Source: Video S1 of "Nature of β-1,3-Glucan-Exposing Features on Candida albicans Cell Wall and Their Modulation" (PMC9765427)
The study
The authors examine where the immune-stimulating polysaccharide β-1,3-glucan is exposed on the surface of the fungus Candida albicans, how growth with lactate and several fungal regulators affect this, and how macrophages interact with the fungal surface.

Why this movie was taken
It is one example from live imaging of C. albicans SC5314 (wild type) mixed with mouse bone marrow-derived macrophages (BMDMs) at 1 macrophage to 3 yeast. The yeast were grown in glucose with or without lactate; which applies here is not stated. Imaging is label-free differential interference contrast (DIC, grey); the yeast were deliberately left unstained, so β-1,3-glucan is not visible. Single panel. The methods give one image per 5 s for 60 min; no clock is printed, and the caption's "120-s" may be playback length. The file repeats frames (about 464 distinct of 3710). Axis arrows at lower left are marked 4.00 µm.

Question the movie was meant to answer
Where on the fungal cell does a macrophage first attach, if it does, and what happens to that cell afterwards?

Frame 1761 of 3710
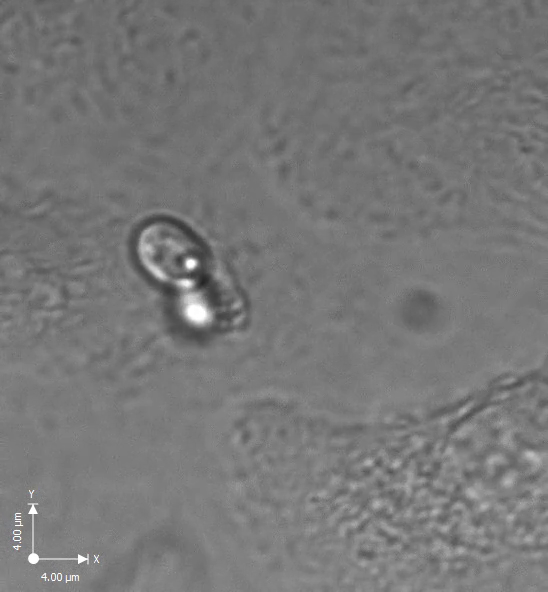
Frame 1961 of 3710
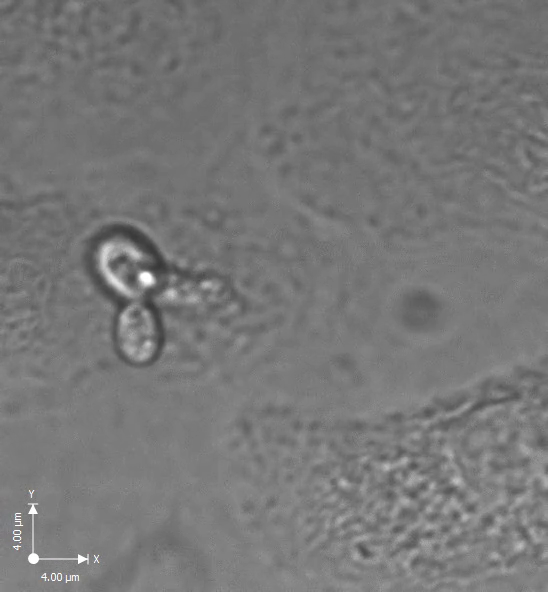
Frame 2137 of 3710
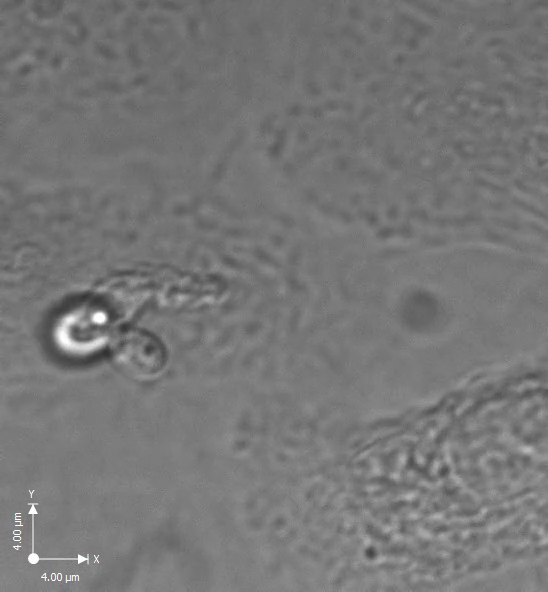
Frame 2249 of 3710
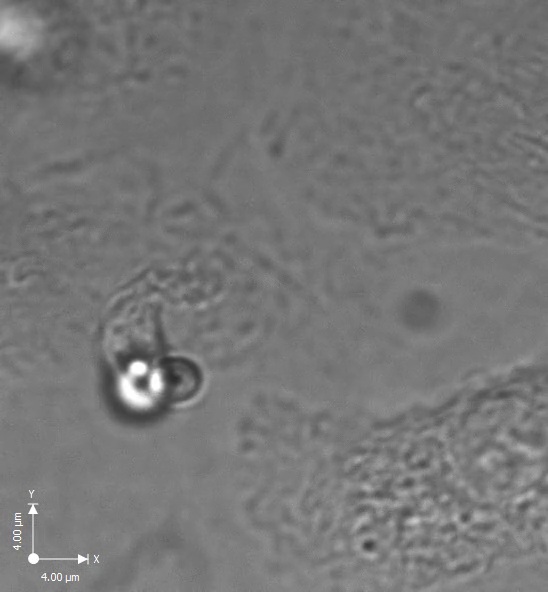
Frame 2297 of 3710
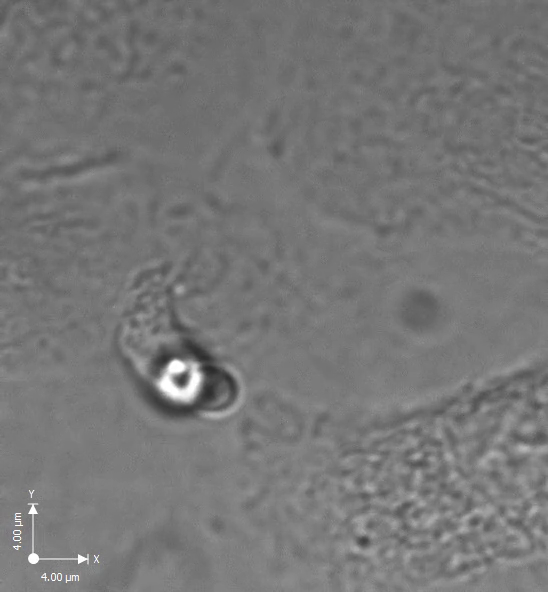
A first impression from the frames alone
The tether's outer end points away from the body of the macrophage thought to own it. Seen: the lobe appears on the side of the pair away from the thin macrophage's body. Its wrinkled outer end stays behind while the mother moves toward that body, so the process lengthens to roughly 10 µm. A filopodium pulling cargo home would have its base toward the cell body. Inference: this may be a dorsal ruffle near the leading margin, stretched as the yeast rides inward, or a process from another overlapping cell. The owner and polarity of the tether remain unresolved, and they change what 'reeling in' means.

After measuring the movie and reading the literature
Macrophage ruffle holds yeast from its far side
In one filmed event, a macrophage caught a budding yeast with a wrinkled flap that appears rooted on its own thin front sheet, so the tether pointed away from the cell body while the yeast lay between that root and the body, and later shortened as the yeast was swallowed.

This is one event in one movie, without a membrane label or z-stack; who owns the far end is therefore inferred.

The geometry the first reader saw is real for part of the time. Nothing projects from the pair at frame 1639; by 1646-1653 a small projection sits beside the mother-bud neck, on the side away from the left macrophage's body, and by 1695-1723 it is a wrinkled lobe. As the mother travels toward that body the outer end hardly follows: mother centre to outer end grows from 6.2 to 11.5 µm. The process points away from the body in 6 of 6 re-tested frames between 1751 and 2122, allowing for reading error and uncertain body position. By 2297 it points the other way (2 of 2).

Who owns the outer end? The ground beyond it flickers more than glass, and its texture flows toward the left macrophage's body in 4 of 4 windows; glass shows no flow. The lower-right cell's margin flows the opposite way, and a quiet strip separates the sheet from the upper-right cell at x 215-290. Later the wrinkled sheet merges into the envelope round the pair, which is carried to the left body. I infer a ruffle of the left macrophage, rooted on its own forward lamella.

Evidence against: the upper-right body also flows left in 2 of 4 windows, the quiet strip is incomplete at x 300-340, body-side flow is weak and of opposite sign, and the outer end's own flow is clear only late. Another cell's process remains possible.

Two corrections. The yeast did not simply ride the lamella inward: it moved several times faster than the sheet, and as fast mostly before the lobe was visible. Drift or swivelling on the anchor would suffice. And 'reeling in' fits only after about 2150, when the process shortens to about 5 µm and the mother swings outward by about 8 µm; whether contraction drives this is untested.

The paper scores binding site and engulfment time only, never names a tether or ruffle, and its supplements concern other matters. Its other macrophage movie shows no such tether (0 of 1). One-sided hoods rising from the lamellipodium are known (PMC7948798), as are contacts left by retracting lamellipodia (PMC3791455). What I did not find, in a limited search, is the long stretched tether whose polarity reverses as the cargo swings past its root.

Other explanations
1. Process from another cell: 15%. Against: quiet strip toward the upper-right cell in columns 215-290, 4 of 4 windows; lower-right margin flows the other way; cargo ends in the left cell. For: the gap is incomplete at x 300-340 and toward the lower-right cell (1.2-1.4 at x 255-290), and thin overlap cannot be ruled out in label-free images.
2. Filopodium based on the body side, pulling cargo home: 4%. Against: angle above 106° in 6 of 6 re-tested frames 1751-2122 and broad shape.
3. The lobe is not macrophage membrane (debris, yeast material, focus halo): 3%. Against: grows from nothing, changes shape, becomes the cup wall.
4. Unseen body-side contact pulls the yeast inward while the far-side lobe merely stretches: 20%, compatible with the main explanation. For: speed exceeds lamellar flow. Against: comparable speeds before visible contact, and an outward swing of about 8 µm in 2110-2310.

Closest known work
Nearest: PMC7948798 (opened). 3D imaging of mouse macrophages: cups start as dorsal thickenings on lamellipodial extensions, commonly extend on one side as a hood, and ruffles roll over the particle. Same: one-sided ruffle on the lamella becoming a cup. Left as new: the roughly 10 µm stretched tether, the temporary far-side polarity and its reversal, on a C. albicans budding pair; not described in the passages read.
PMC3791455 (opened): filopodium hook and lamellipodium shovel for E. coli; retracting lamellipodia leave filopodia-like contacts; cites filopodia pulling targets to the body. Differs: surface-stuck bacteria, no inward movement.
PMC5299216 (opened): bead on a fibroblast lamellipodium carried rearward. Differs: no tether, no uptake.
PMC8053999 (opened): macrophages fold C. albicans hyphae. Differs: after engulfment.
PMC9589029 (opened): fungal uptake timing; words ruffl, filopod, tether, protrusion, pulled, drag absent.
PMC3305454, PMC8191298: search listing only, not opened.

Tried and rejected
Automatic outer-end segmentation failed because lamella texture merged with the process; positions read by hand and error-tested. First flow estimate kept the static camera pattern and was biased toward zero. Lag-10 flow hit the search limit or false peaks. Lags 2-5 used. Body-side flow came out weak and of opposite sign, so a continuous flow field is not claimed. Flow direction alone as proof of ownership was dropped: the upper-right body gives both signs. Ownership by brightness abandoned: the lamella is nearly invisible in single frames.

